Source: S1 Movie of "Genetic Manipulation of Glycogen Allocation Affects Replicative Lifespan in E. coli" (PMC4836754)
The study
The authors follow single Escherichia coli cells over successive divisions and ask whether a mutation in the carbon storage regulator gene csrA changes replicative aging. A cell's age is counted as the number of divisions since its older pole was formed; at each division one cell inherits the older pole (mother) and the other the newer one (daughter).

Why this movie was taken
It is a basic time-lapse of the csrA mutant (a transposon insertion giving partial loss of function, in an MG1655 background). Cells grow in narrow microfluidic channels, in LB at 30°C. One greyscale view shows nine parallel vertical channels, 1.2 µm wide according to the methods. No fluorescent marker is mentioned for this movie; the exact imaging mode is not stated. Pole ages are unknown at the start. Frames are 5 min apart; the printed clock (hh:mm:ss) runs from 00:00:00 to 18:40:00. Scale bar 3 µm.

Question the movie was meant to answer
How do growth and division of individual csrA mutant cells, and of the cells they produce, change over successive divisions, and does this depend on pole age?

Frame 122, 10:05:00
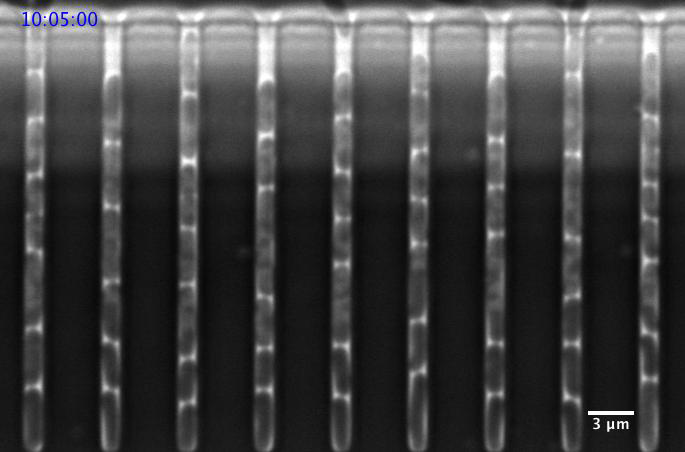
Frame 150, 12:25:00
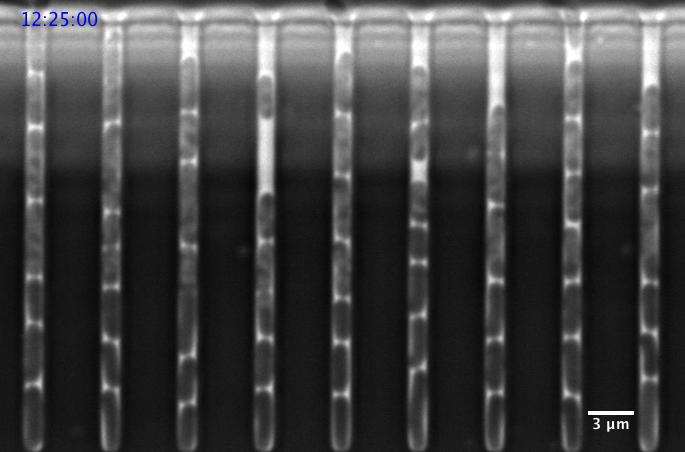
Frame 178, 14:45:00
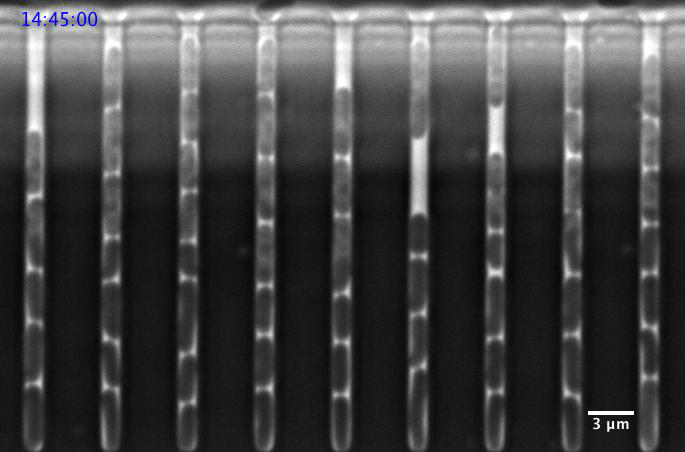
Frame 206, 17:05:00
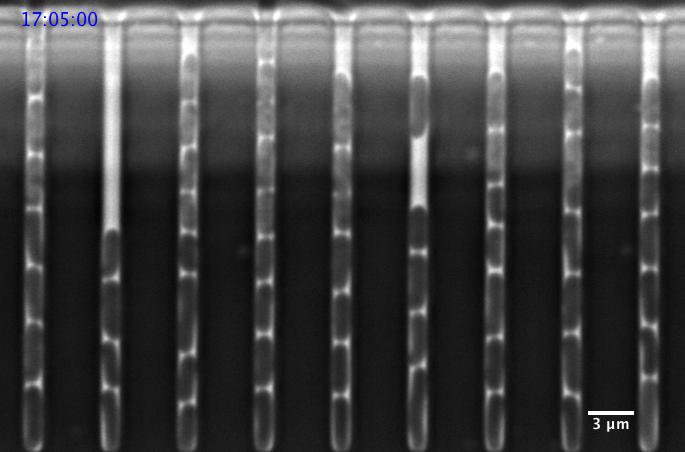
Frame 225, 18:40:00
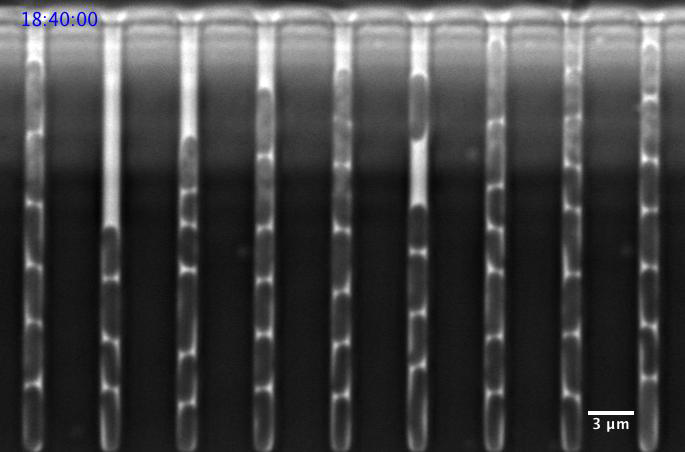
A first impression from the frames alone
A cell arrests away from the dead end with clear medium on both sides, partly separating pole age from depth. Seen: from about 12:25-12:45 a cell detaches from the file, with medium between it and the inner cells. It keeps growing and shedding outer products while keeping the same inner pole. A smooth region is noted at that pole. By 15:40 (frame 189) the outer product is gone, and the remaining inner product stays near 4 µm to the end, about 3 h, when a cycling cell would double about four times. It is neither at the closed end nor pressed against an arrested neighbour. Inference: roughly 3 h of growth on one retained pole before arrest is close to the typical 3.3 h per step in packed files, so the same pole-counting process may run in free medium. This is the cleanest evidence here that the inherited pole, not position, carries the defect. It is one cell, and injury or past deprivation is possible.

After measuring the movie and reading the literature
Detached mutant bacterium still stops after five divisions
One mutant E. coli cell (1 of 1 found) that drifted free of its inner neighbours divided five times on the same pole and then stopped, in the way the source paper already reports for this mutant.

The tests that would settle the cause could not be run: there is no permeability dye, glycogen marker or nucleoid marker in this movie, and no second detached cell. The claim therefore rests on 1 of 1 cell.

The observation itself holds. In channel 6 the focal cell is the outer sister made when the fourth cell of the stack last divided, around frames 147-149. Medium opens behind it at frame 151, and the gap widens as outer products are pulled towards the exit. Counted by eye, it divides about frames 157, 167, 172, 181 and 187, on one retained pole, in about 195 min. From frame 189 it has medium on both sides. It then elongates from 3.66 to 4.25 µm in three hours without a septum.

It resembles its packed relatives. An imperfect automatic count of 31 steps gives a median of 180 min and four divisions, and later elongation is similar in 14 of 16 packed cells. Aligned on its inner pole, the cell shows a smooth dark zone that lengthens and fills it as the last septum forms. This gradual course favours the published process over sudden injury.

Some results go against that reading. The numerical texture measure supports the smooth zone only weakly, and interior intensity steps from 0.299 to 0.272 when the last sister leaves. An isolated cell in S3 Movie is inert throughout for unknown reasons. My wild-type control was not clean, because marker zones also grow at the dead end there.

The interpretation is partly supported. Arrest did not need continued contact or the dead end in this cell, but that does not make it the cleanest evidence. Packed cells already arrest one after another from the dead end towards the exit, and Individual A in S2 Movie stops after three divisions on agar, with no dead end. S9 Fig shows DNA loss in old-pole cells on agar.

The nearest known work is the source paper. It reports arrest at a median pole age of four, GlgA-GFP filling from the old pole and loss of Hns-GFP, and 22 similar lifetimes in S1 Fig. That the smooth zone is glycogen, and that the chromosome was lost here, are inferences from that match. Fig 2, S4-S8 Figs and S1 Text were not opened. What remains as new is small: one detached cell in a channel that completed the known course.

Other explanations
Injury when the last outer sister was lost, about 0.06. It predicts an abrupt change. Against it: the smooth zone grew for about 3 h beforehand, the cell stays dark and elongates 16%. For it: relative interior intensity drops from 0.299 to 0.272 exactly at frames 188-189, though most of the fall is gradual (0.397 at 155, 0.316 at 175) and the cell moved 5 px in banded illumination in that frame. The permeability test cannot be run. In S3 channel 5 an isolated cell with medium around it does not grow at all for 15 h: its history is unknown, and it shows that a free cell can be inert for other reasons.

Local starvation, about 0.03. Against: the cell ended near the exit with medium on both sides, while files in several neighbouring channels (for example 1, 3, 4, 5, 8) still divide at similar depth. Nutrients were not measured.

Earlier crowding, about 0.02: the pole formed against an arrested neighbour and lay against it for up to about 20 min; inherited cytoplasm cannot be excluded.

Swap with another cell, about 0.01: the inner pole can be followed at 5 min spacing and its smooth zone lengthens steadily.

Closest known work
PMC4836754 (the source, opened) is nearest: same mutant, arrest at the same pole ages, filling from the old pole, and arrest on agar without a dead end. What is left as new is one detached cell inside a channel.

PMC5938360 (opened): nutrient shielding and friction limit growth in mother-machine channels; short channels of suitable width support growth about as in liquid. Bears on the position rival; no csrA and no arrest by pole count.

PMC12802146 (opened in part): old-pole protein aggregates slow growth in proportion to the space they fill; different material, decline rather than arrest.

PMC12706056 (abstract opening only, not opened): glycogen phase separation and asymmetric division in E. coli between exponential and stationary phase.

PMC3636022 and PMC11578582 (abstract openings only): polar aggregates and ribosome asymmetry.

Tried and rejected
Backward tracking of septum lines merged arrested lines with moving septa; its step lengths (45-430 min) are discarded. The lowest-septum method still miscounts and gave only one division for part of the focal cell's life, so that cell was counted by eye. Automatic outer edges before arrest are too noisy for growth rates, so no growth-rate decline is claimed. The interior reading of the fourth arrested cell at frame 155 (0.384) is discarded because its boundaries were fixed from later frames.

All nine channels were searched: channel 7 has gaps near frames 165-180 behind cells that rejoin the stack and later arrest; channels 1, 2, 4 and 5 have gaps ahead of cells that close up or are swept away. None is a second clean case.

Wild-type control: GlgA-GFP zones also grow from the dead-end pole and are hard to score for septa, so I rely on the paper's own wild-type counts.

